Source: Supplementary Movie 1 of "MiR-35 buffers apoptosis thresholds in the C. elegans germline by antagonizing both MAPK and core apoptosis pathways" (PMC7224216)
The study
The authors irradiate C. elegans and examine how the miR-35 family, the MAPK pathway and the core apoptosis pathway act in germ cells after DNA damage.

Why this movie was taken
To follow NDK-1 protein in living germ cells after irradiation. The worm carries GFP (green, the only channel) fused to NDK-1 at the endogenous gene, with the predicted miR-35 binding site in the ndk-1 3′-UTR mutated. Young adults received 60 Gy, were immobilised on agarose with tetramisole and imaged immediately with a 40x water objective, at 6 images per minute with 1 µm Z-slices. Images were selected to keep a target germ cell in focus, so frame spacing may be uneven. Single panel; red clock, 22:49:22 to 22:57:31. Scale bar 51 µm.

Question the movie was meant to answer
How do the level and distribution of GFP-tagged NDK-1 in individual germ cells, and the cells' appearance, behave over time after irradiation?

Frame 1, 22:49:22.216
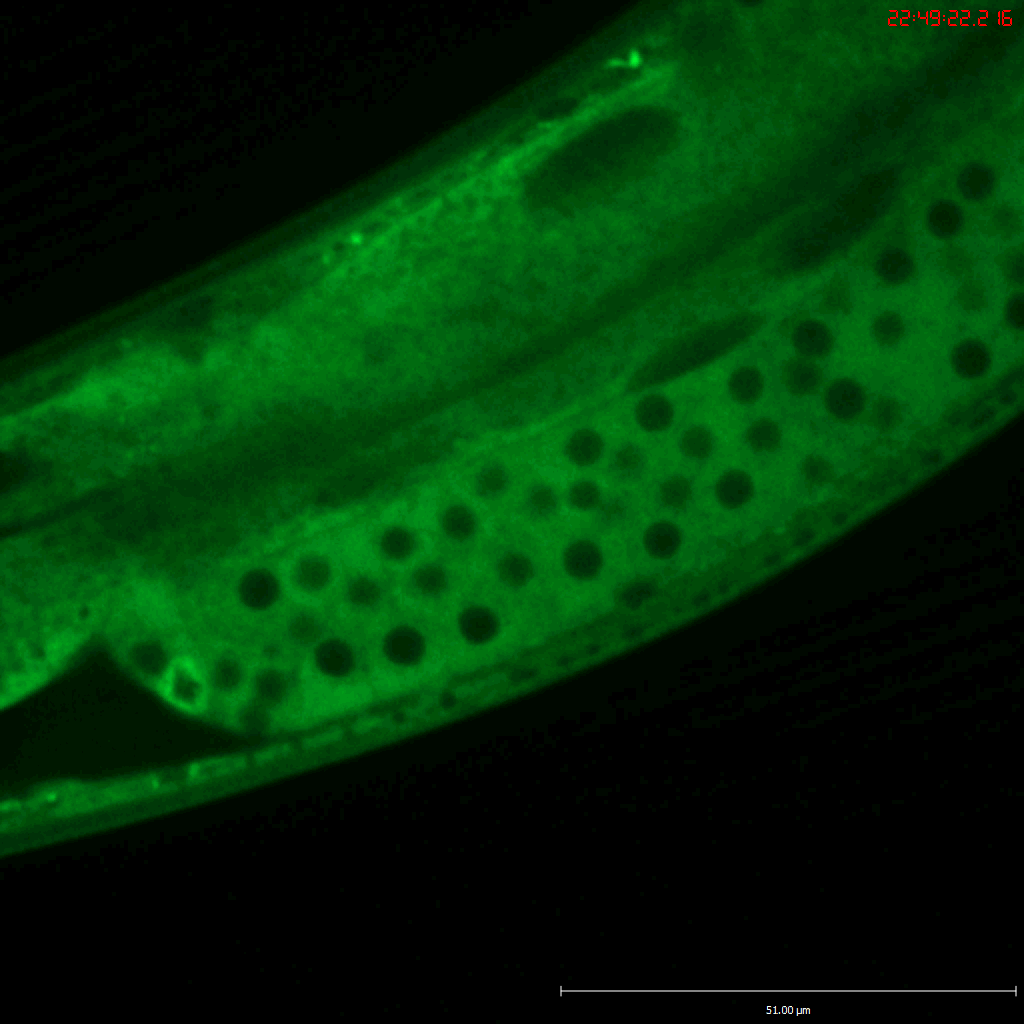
The gonad of this hermaphrodite is a syncytial tube: germ nuclei line its wall, each in a cytoplasmic compartment open to a shared core, with thin somatic sheath cells outside. In normal worms some germ cells die by apoptosis in late pachytene, near the gonad bend, and sheath cells engulf them. DNA damage adds to these deaths through CEP-1/p53 and the core CED pathway. NDK-1, a nucleoside diphosphate kinase, is known to support Ras/MAPK signalling and corpse engulfment. Here its predicted miR-35 site is mutated, so that brake on its expression should be lifted, and the movie asks how NDK-1 behaves in single germ cells after 60 Gy.

At the start, NDK-1::GFP fills the germline cytoplasm fairly evenly and is largely excluded from nuclei, which appear as round, regularly spaced dark discs typical of meiotic germ cells, probably pachytene. The intestine alongside also expresses it. One cell at the gonad edge already differs: a bright NDK-1 shell surrounds a small, irregular dark centre. It is probably an early dying cell separating from the syncytium, though radiation need not be the cause. One frame cannot show whether the shell is the germ cell's own cytoplasm or enclosing sheath.

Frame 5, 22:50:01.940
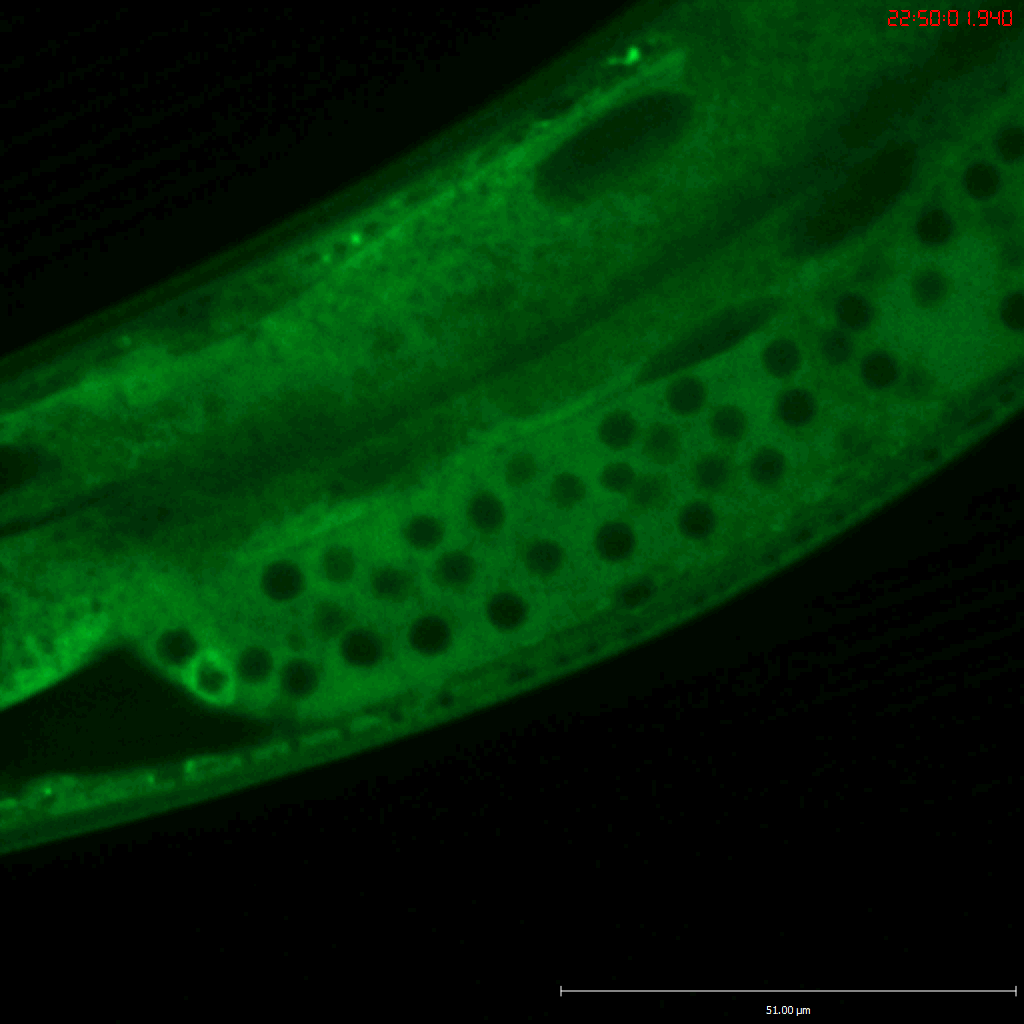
The germline is sliding along the body cavity as a coherent tissue, while its early candidate dying cell stays in place among its neighbours. Body-wall landmarks hold still, yet germ nuclei shift about 3 µm near the shelled cell and up to about 6 µm farther along the tube, so the gonad is also stretching slightly. The pull probably comes from residual sheath, gut or body-wall muscle activity under tetramisole, rather than from migrating germ cells.

The cell's NDK-1 shell persists for 40 s and travels with the adjacent nuclei, so it is a lasting feature of that cell. It now looks rounder and more continuous, but it blurred and sharpened again in between as the focal plane shifted, so further rounding or NDK-1 enrichment is not established. The surrounding germ cells keep round nuclei that largely exclude NDK-1, and none develops a new shell, which fits death of single cells within an otherwise intact syncytium.

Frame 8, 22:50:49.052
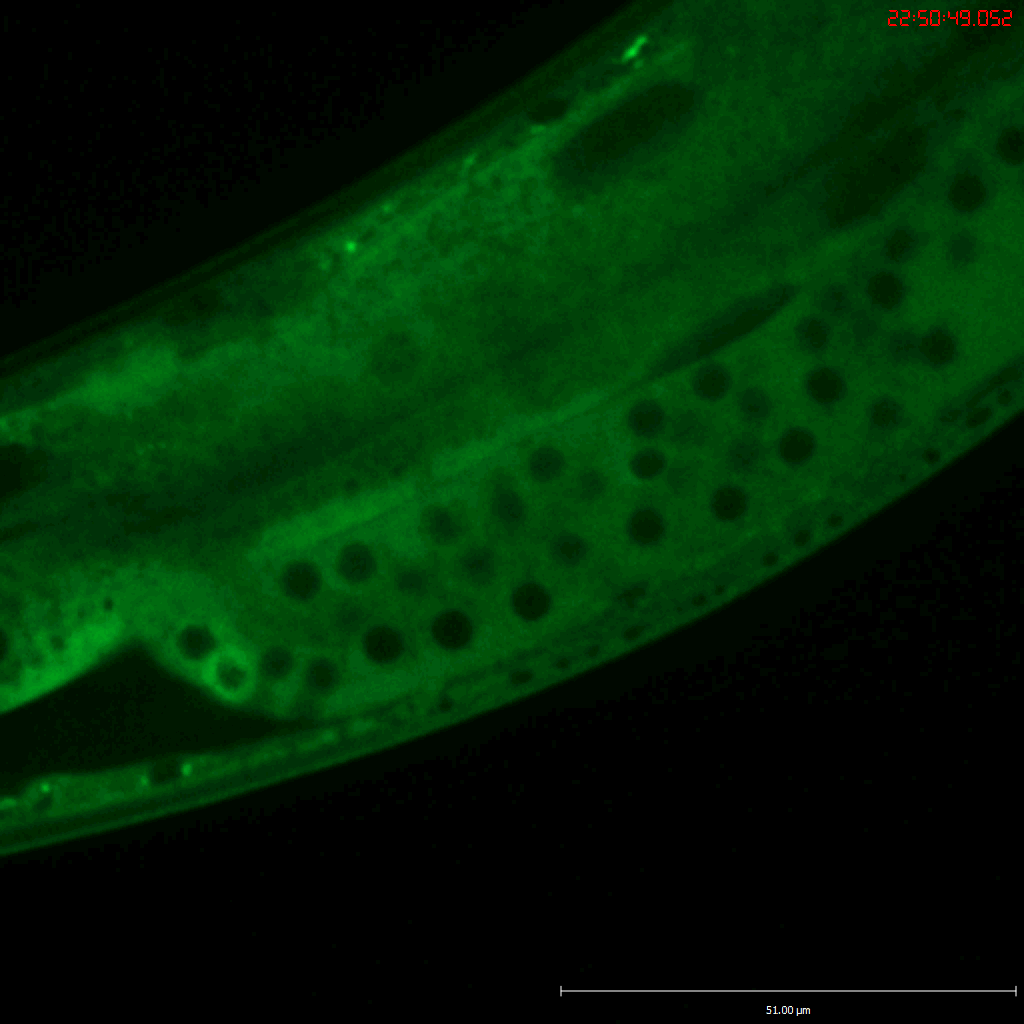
The germ cell next to the candidate dying cell, on the side away from the long file of arm nuclei, now begins to stand out. NDK-1 in its cytoplasm goes from about level with the rest of the germline to roughly 1.3 times that level over 47 s. Its own brightness holds while germline cytoplasm dims by about a fifth, so uniform bleaching does not explain it; accumulation or better retention could. Arm nuclei keep their size and the germ cells around them show no such rise, so a change of focus is a weaker explanation. Its nucleus stays round, NDK-1-poor and nearly 4 µm across.

The candidate dying cell keeps its shell and its place beside this neighbour, neither expelled nor cleared. Its shell now looks dimmer and thicker and its centre less dark, more likely a changed optical section, perhaps with bleaching, than NDK-1 loss or entry into the nucleus.

The gonad keeps sliding past the gut and body wall with its germ cells in order. Movement is fastest in the first few seconds, then slows: about 2 µm at the shelled cell and 4-5.5 µm farther along. This graded movement fits an elastic, sheath-wrapped tube being passively pulled, probably after a brief residual muscle contraction.

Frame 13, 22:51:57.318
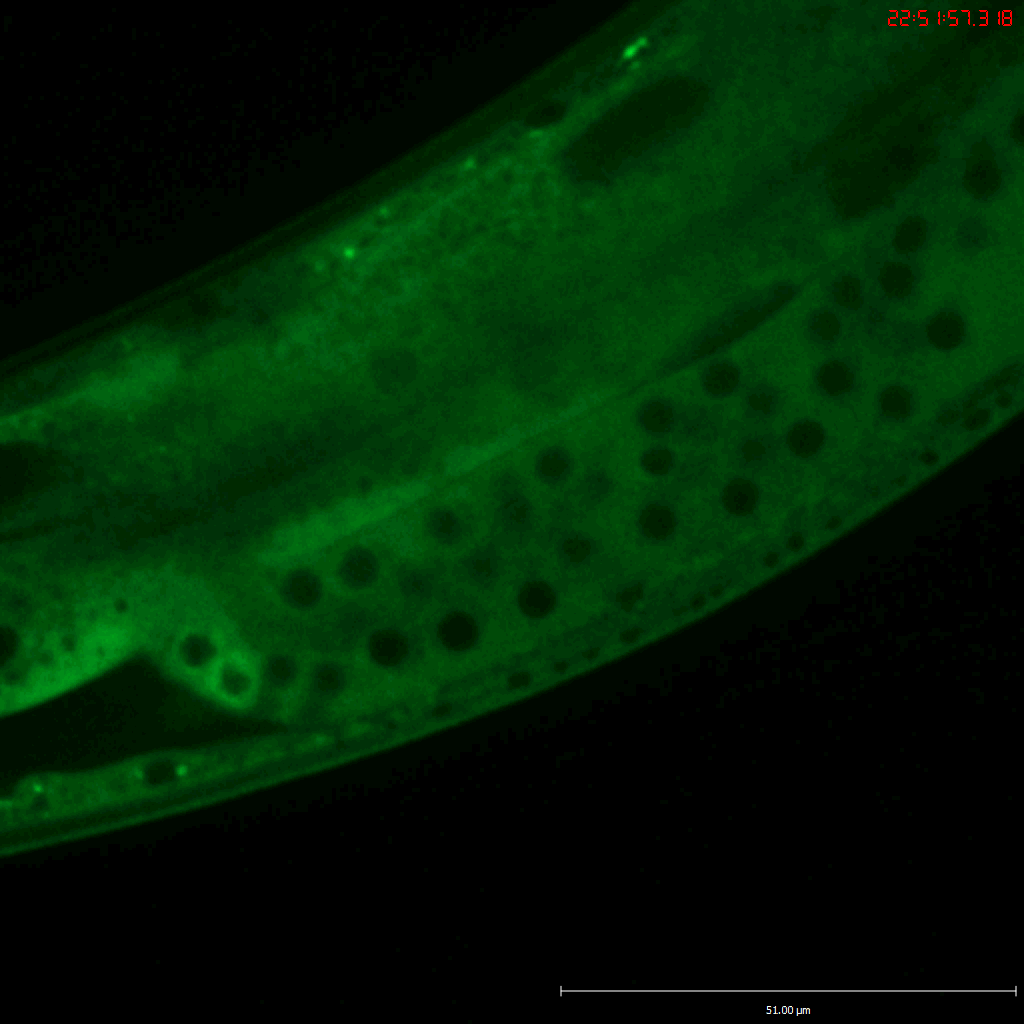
The neighbouring germ cell gains an NDK-1-rich rim that is now visible on several sides, rising from about 1.3 to 1.5 times the surrounding germline cytoplasm over these 68 s. Its NDK-1-poor centre narrows from about 3.7 to 3.4 µm while nuclei along the arm stay at 4.1-4.3 µm. Local enrichment followed by nuclear shrinkage would fit a second cell entering the same state as the first, but sheath cytoplasm wrapping it could give the same rim, and a small change of section could account for part of the narrowing.

The candidate dying cell stays in its compartment at the gonad edge, with no sign of bursting, expulsion or clearance. About 20 s in, its NDK-1 shell is bright and sharp again around a dark centre, which supports the earlier view that its fading came from the optical section rather than protein loss. The shell then looks thicker and the centre smaller, but two neighbouring nuclei darken and fade with the same timing, so progressive shrinkage of this first cell is not established.

The gonad has nearly settled, creeping about 0.8 µm near the shelled cell and 1.4 µm farther along, while other germ nuclei keep their spacing.

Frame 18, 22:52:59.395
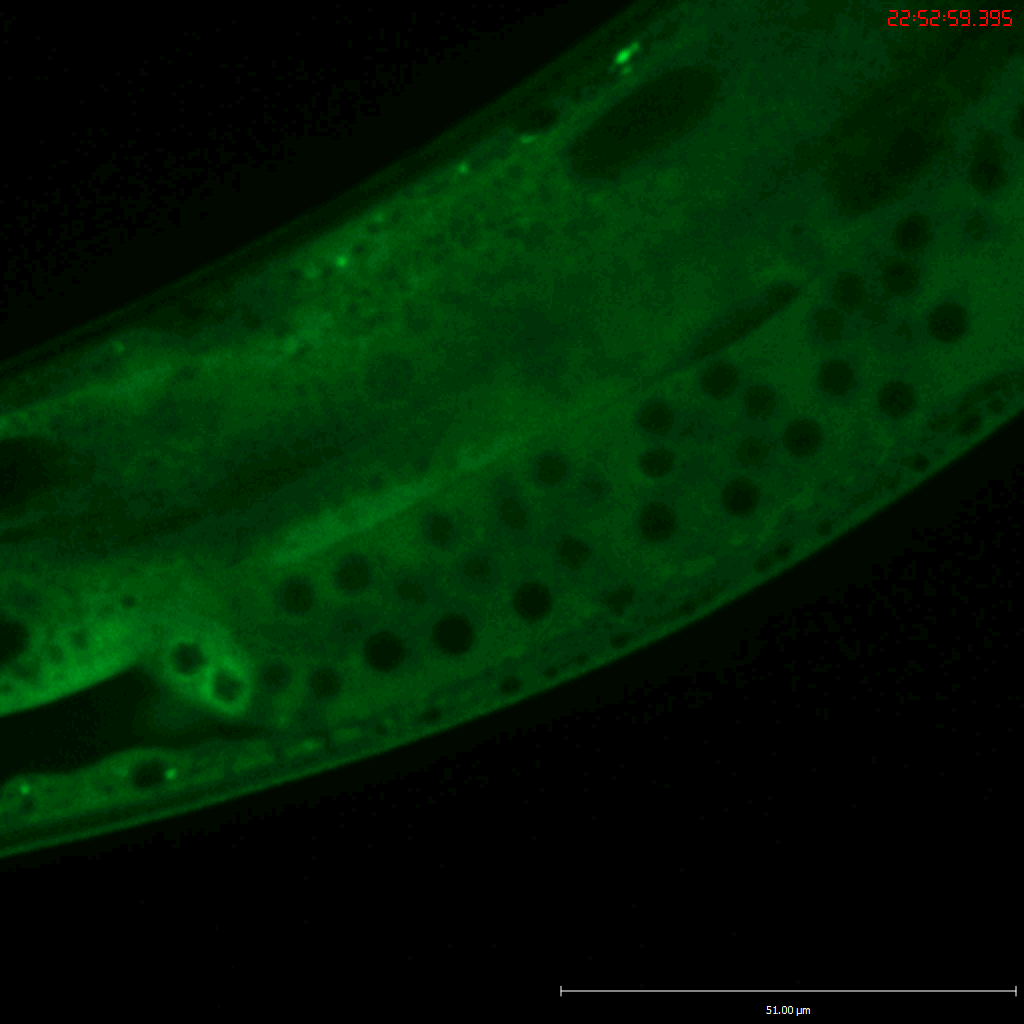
The second germ cell's NDK-1 rim persists and closes, reaching about 1.7 times the germline cytoplasm over these 62 s, so local enrichment is probably real. Its centre stays NDK-1-poor but is now about 3.3 µm across and no longer smoothly round, while arm nuclei remain round and above 4 µm. This favours a second cell separating from the syncytium, probably with its nucleus condensing or deforming; sheath or other somatic cytoplasm pressed around it remains possible, since the rim still merges with bright tissue on one side.

The candidate dying cell keeps a compact NDK-1 shell around a dark centre, and about 12 s in that centre looks larger again. Two neighbouring nuclei darken at the same moment and then fade, so the earlier small centre was a matter of optical section and not irreversible shrinkage. The centre stays angular where nearby nuclei are round, which fits a shrunken or deformed nucleus but does not prove apoptosis.

The body wall, still until now, shifts about 1.2 µm. The two rimmed cells move with it while mid-arm nuclei barely move, so the gonad stretches by roughly 1 µm between them, probably passively. No other germ cell forms a shell.

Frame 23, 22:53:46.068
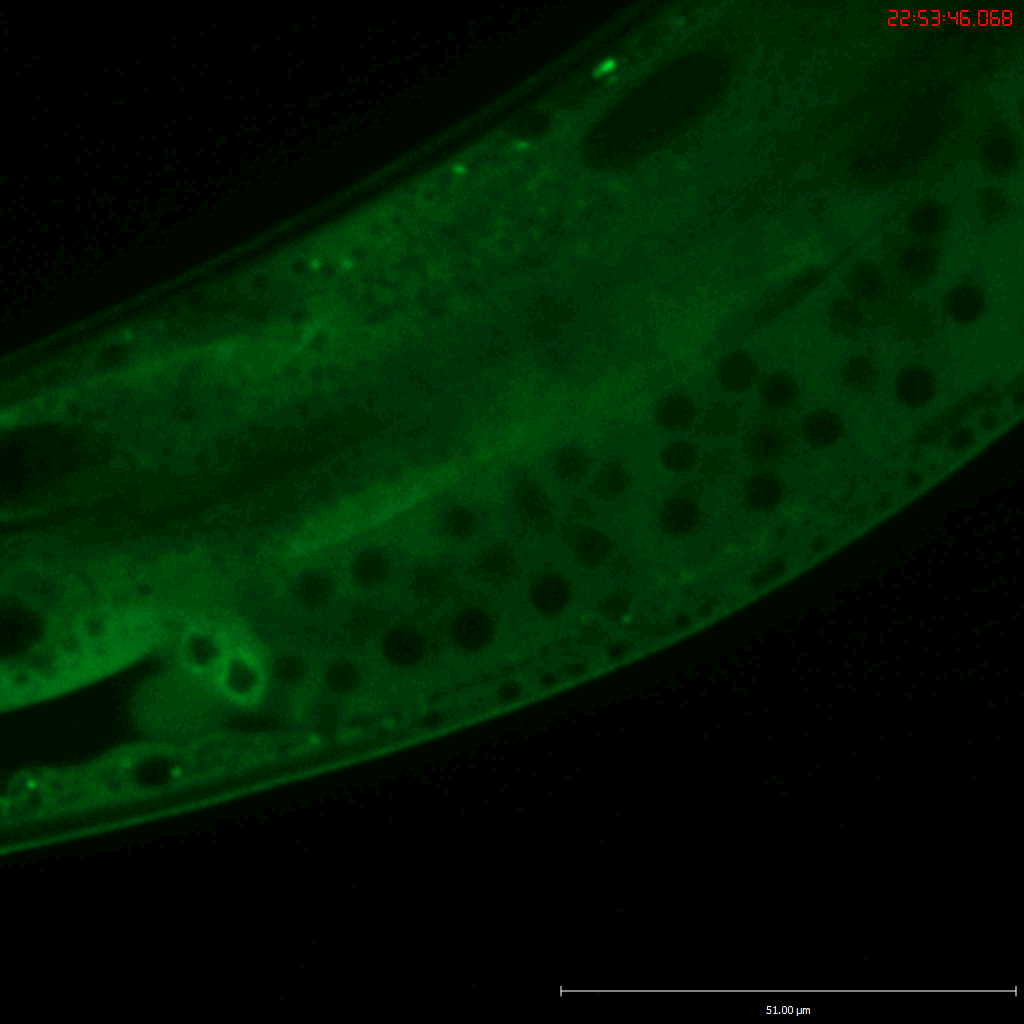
Both germ cells now sit in closed NDK-1 rings, joined side by side through these 47 s. The partner's rim reaches about 1.8 times the germline cytoplasm, close to the first cell's, and its irregular centre narrows from about 3.3 to 3.0 µm, now as small as the first cell's. Most arm nuclei keep their size, which supports a real decrease, although some nuclei nearby fade and return with the section. The first cell's centre does not clearly shrink. Two neighbouring cells converging on the same compact form fits dying germ cells, without showing whether the rim belongs to them or to sheath.

A rounded lobe with weak NDK-1 signal becomes clearer beside the pair, occupying part of a space that was nearly empty. It is faint early and most distinct at the end. It is probably soft tissue, perhaps somatic gonad, bulging or coming into the section; nothing visible shows it engulfing either cell.

Midway, one bright punctum near the opposite body wall jumps about 2 µm against the gonad's direction, while most others move less than 1 µm and the section also changes, so a contraction is only possible. The germline then slides faster, ending about 2 µm along near the pair and nearly 3 µm farther up.

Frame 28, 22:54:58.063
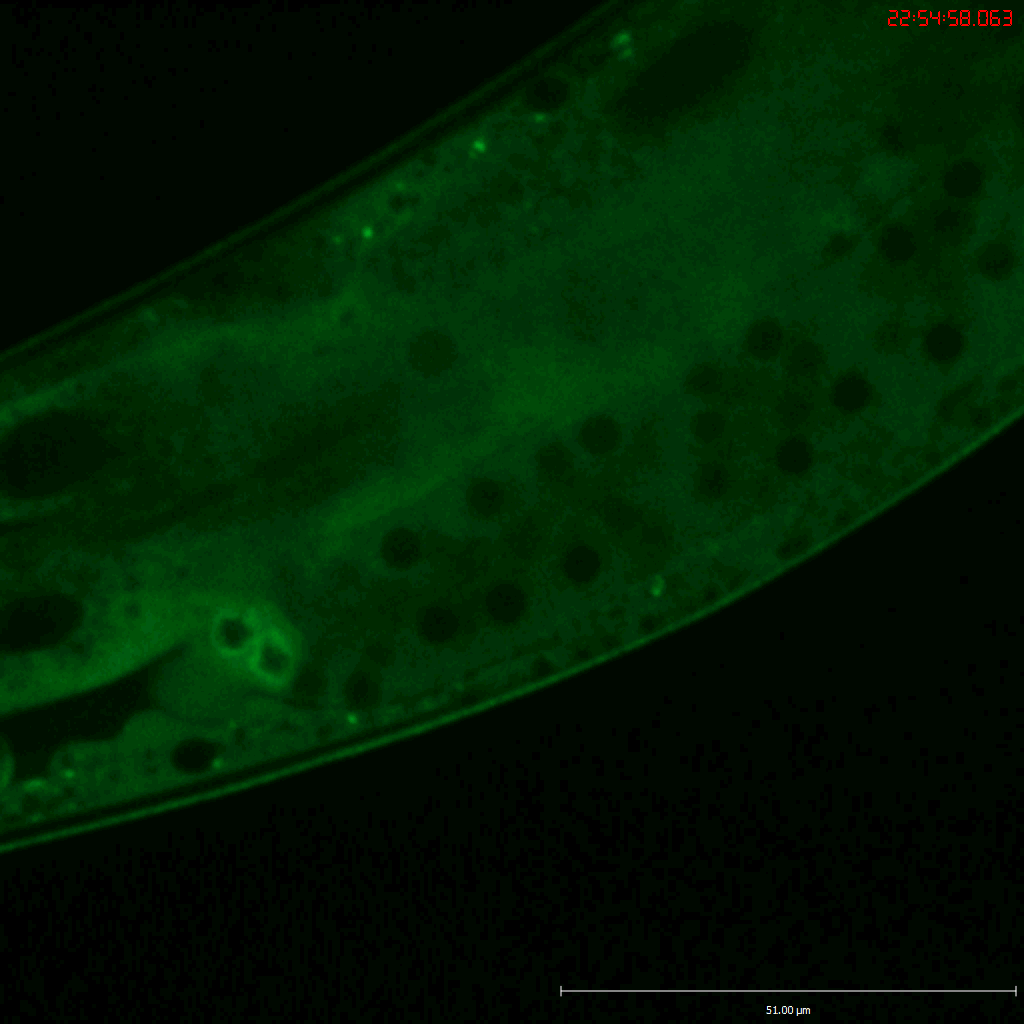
Both rimmed germ cells keep closed NDK-1 rings for another 72 s, with a bright partition between them, so the second ring is as durable as the first. The rings lose less than a tenth of their brightness while germline cytoplasm loses about a third; this fits continued retention or enrichment, but focus and the display's black level also change, so the gain is not firm. The partner's centre stays compact and somewhat irregular at about 3 µm, holding its reduced size. In the last 10 s the first cell's centre becomes smaller and less dark, just as several germ nuclei fade and a large, probably intestinal, nucleus appears, so a changed optical section explains this better than shrinkage. Neither cell bursts, is expelled or is cleared. The pair could be two dying cells or sheath-enclosed germ cells; this signal cannot distinguish them.

The rounded lobe stays beside them and travels with them, supporting real tissue, without visibly enclosing either cell.

Gut, gonad and body-wall puncta all move about 3.5-5 µm the same way, fastest after the first 17 s. The worm is probably slipping lengthwise, with slight internal shear. No other germ cell forms a shell.

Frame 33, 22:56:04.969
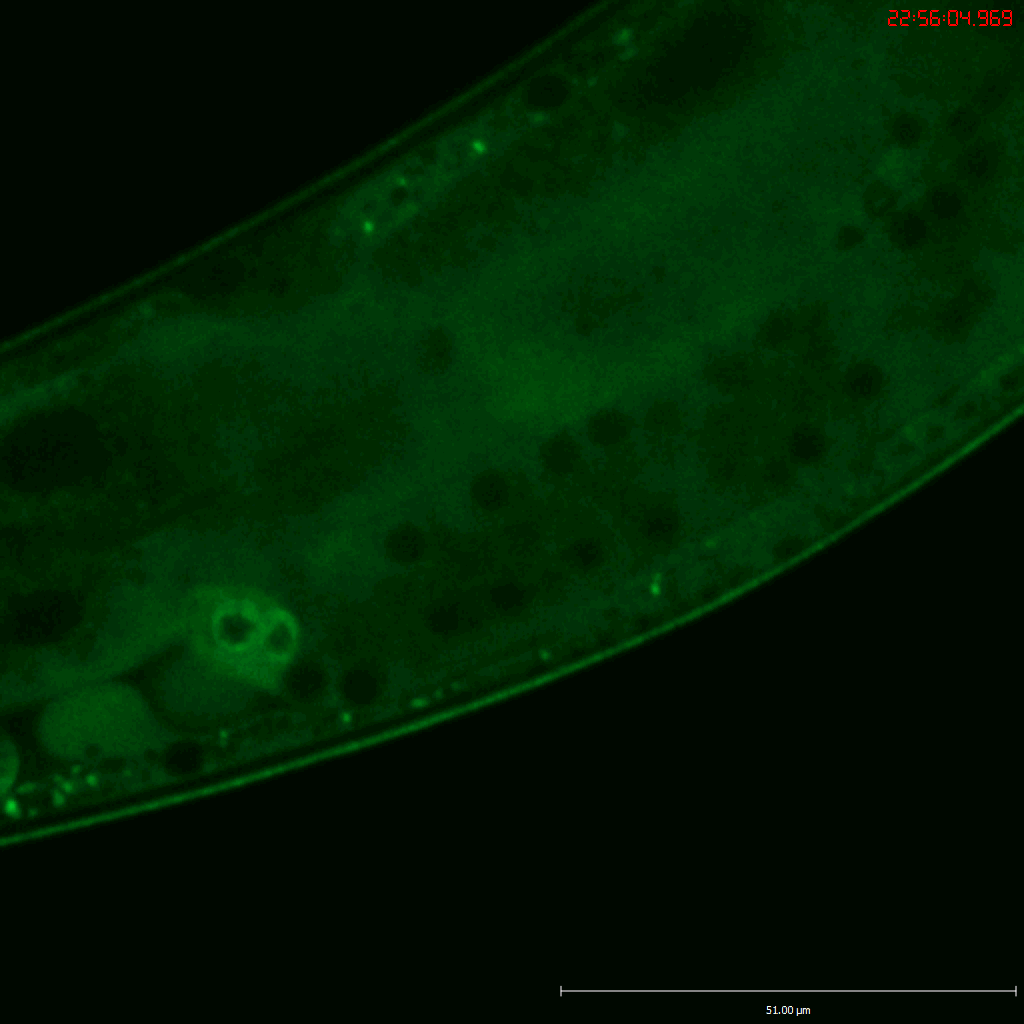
The two rimmed germ cells remain joined in the gonad, but now appear to sit inside a broader patch of NDK-1-rich cytoplasm. Both rings and their partition persist for another 67 s, and the surrounding patch stands out more as the nearby gut dims. This modestly favours sheath cytoplasm enclosing both cells: sheath cells around dying germ cells are known to express NDK-1 strongly (PMC3962447). A shared germline origin remains possible. In the last 30 s the first cell's ring shifts a little over 2 µm around its partner and looks narrower, while the partner's centre stays about 3 µm across. Two nuclei beside the first cell barely move while mid-arm nuclei fade, so the cause may be an oblique section or a slight turning of the pair.

A small bulge of tissue along the body wall enlarges into the body cavity and, within 10 s, appears as a smooth, oval NDK-1-containing body about 12 µm long. It is probably somatic, perhaps a coelomocyte or a tissue lobe entering the section, rather than an expelled germ cell.

Body-wall puncta hardly move, while germ nuclei creep about 0.5 µm near the pair and 2 µm farther along, so gonad stretch resumes.

